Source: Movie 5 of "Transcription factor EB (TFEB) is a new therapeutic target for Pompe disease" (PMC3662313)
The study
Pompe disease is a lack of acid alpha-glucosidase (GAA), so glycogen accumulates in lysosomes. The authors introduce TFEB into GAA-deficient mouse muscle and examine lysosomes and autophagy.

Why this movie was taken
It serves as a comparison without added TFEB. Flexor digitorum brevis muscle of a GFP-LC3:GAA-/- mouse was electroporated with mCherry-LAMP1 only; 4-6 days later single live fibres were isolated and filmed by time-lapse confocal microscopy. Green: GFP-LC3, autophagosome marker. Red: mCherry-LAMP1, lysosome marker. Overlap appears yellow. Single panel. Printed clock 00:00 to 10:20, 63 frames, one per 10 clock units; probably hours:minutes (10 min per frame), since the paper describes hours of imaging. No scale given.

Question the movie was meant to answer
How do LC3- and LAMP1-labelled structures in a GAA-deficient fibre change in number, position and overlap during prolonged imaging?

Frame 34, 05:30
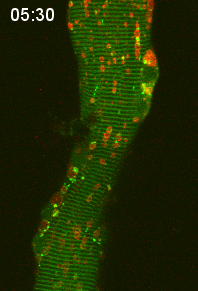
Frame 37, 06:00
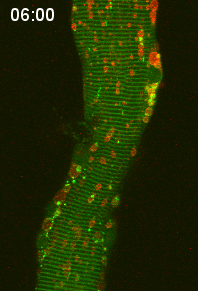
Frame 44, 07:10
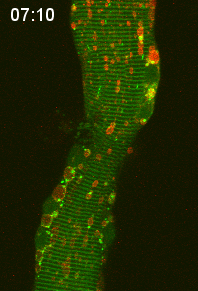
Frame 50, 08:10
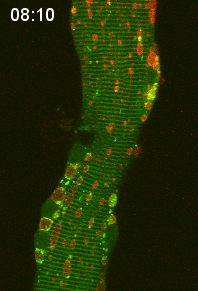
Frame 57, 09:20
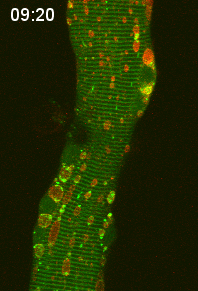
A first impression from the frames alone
LC3 progressively coats the rims of large marginal lysosomes, while equally large lysosomes just inside stay LC3-poor. Seen: around 05:30 the big marginal LAMP1 bodies carry one or a few LC3 spots. From about 06:40, and clearly by 07:50-09:20, LC3 lies in patches or arcs around much of their outline, with the centre still LAMP1-weighted. The long LAMP1 ovals in the next lane, in the same slices (07:50-09:40), have almost no LC3. A general gain in signal or a simple focus change would not pick out one class. Established: LC3 can reach lysosomes by fusion of autophagosomes, by engulfment of damaged lysosomes, or by direct conjugation to a single stressed lysosomal membrane. Inference: the marginal lysosomes may be selectively stressed or damaged and recruit LC3 to their own membrane, or only they may be reachable by autophagosomes because myofibrils shield the others.

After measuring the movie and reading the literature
Autophagy marker gathers on edge lysosomes in one fibre
In one diseased muscle fibre, all six large lysosomes measured at the fibre edge carry an autophagy marker on their rims while three long ones further inside carry it only near their tips, but the other films do not show a general edge-versus-inside rule and the source paper already presents marker-bearing edge lysosomes.

What counts against the finding comes first. It is one fibre. None of three other measurable LC3 films repeats it: in Movie 6 large inner lysosomes gain LC3 before marginal ones (0.120 versus 0.012 at mid-film), Movie 2 is also higher inside, and Movie 5 shows no clear difference among large bodies. Automatic segmentation of this very film gives only p = 0.065 for large bodies late on, and a looser mask gave no difference.

In the bodies the reader pointed to, the contrast is there. At frames 48-58, 6 of 6 large marginal bodies, four on the named edge and two opposite, have more bright green on their rims than 95% of shape-matched striation positions; 0 of 3 inner ovals do. Three of the six show a near-closed ring in at least one frame; two of the others are only patchy, and none of the inner ovals is ringed. In the clearest case spots at frames 39-42 become arcs and then a ring by 46-50, beside a yellow LC3/LAMP1 body.

Two parts of the description fail. Coating is not steadily progressive: of three bodies followed, one rises, one spreads without gaining, and one peaks and falls. And inner ovals are not bare: LC3 sits near their poles, 9.5-18.5% bright pixels against 0-3.5% along the sides. Gain is stable, but the inner ovals enter focus only after about 07:10, so their earlier state is unknown.

The file is probably Movie 7, a Flag-TFEB fibre captioned as docking of autolysosomes to the plasma membrane, because sd7 is the file missing from the list and the others fit their captions. This is inference. If right, the core is the authors' own point: doubly labelled bodies along the plasma membrane, in text and Fig 5B. Fig 4 shows docked bodies without obvious LC3. The rings and the pole pattern are not described in what I read.

The cause is untested. Autophagosome delivery and fusion is most economical (about 55%), since LC3 arrives as spots; blocked access along myofibrils is only inferred, and Movie 6 argues against it as a rule. Direct conjugation to one stressed membrane (about 22%) resembles chloroquine-swollen vacuoles, but acute damage acts within minutes, and nothing here reports damage or counts membranes. Unfused autophagosomes are not excluded either.

Z-stacks with galectin-3, ATG16L1 WD40 versus FIP200 loss, and electron microscopy of a ringed body would decide it.

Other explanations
1. Direct LC3 conjugation to the limiting membrane of stressed lysosomes, about 22%. For: near-closed rings in 3 of 6; LC3 is known in the limiting membrane of swollen LAMP1 vacuoles after chloroquine in MEFs; galectin-3 is raised in Pompe mouse muscle. Against: M3 starts as spots and takes about an hour, whereas acute damage gives LC3 in under 12 min. Deciding tests (damage reporter, ATG16L1 WD40 or FIP200 loss, EM) cannot be run here.
2. Unfused autophagosomes beside or engulfing lysosomes (lysophagy), about 18%. For: patchy M2 and M4, low resolution (198 x 291 px). Against: M3's smooth ring on the LAMP1 outline.
3. Focus, gain or bleed-through as the whole cause, about 5%. Focus alters which bodies appear, but late marginal and inner bodies have similar red (83-102 at frames 50-58) and different rim green in the same frames. That inner ovals carry equal LC3 at another depth is not excluded: no z-stack.

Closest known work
Nearest: PMC3662313 (source; opened in part): same LC3/LAMP1 bodies along the plasma membrane. Left over: LC3 spreading into near-closed rings (3 of 6 bodies) and LC3-poor sides of inner ovals, in one fibre.
PMC12128658 (opened in part): LC3 in the limiting membrane of swollen LAMP1 vacuoles, chloroquine, wild-type MEFs; not muscle.
PMC10561555 (opened in part): GFP-LC3A goes directly to damaged lysosomes within 12 min; MCF10A cells, no position effect.
PMC7564159 (opened in part): review; impaired fusion seen in live LC3/LAMP1 fibres and raised galectin-3 in Pompe mouse muscle.
PMC5678083 and PMC3001465 (abstract openings only): TFEB delivery and PGC-1alpha in Pompe mice.

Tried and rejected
Steady progressive coating: rejected (1 of 3 bodies followed rises in amount). 'Almost no LC3' on inner ovals: replaced by LC3 near the poles. General marginal rule: rejected (0 of 3 films). Loose-mask edge comparison: rejected for capturing only 4-5 marginal objects per window; it showed no marginal excess (0.21 vs 0.21 late, p = 0.6). Tighter mask: all sizes 0.158 vs 0.081 late, but large bodies p = 0.065, and an all-size difference already at frames 34-40 (0.133 vs 0.061). p-values pool repeated frames and are descriptive. I3, cut off in a check, was re-measured. R1 and R2 were placed by eye; their outlines were not displayed. 'Control without TFEB' replaced by 'probably Movie 7'.

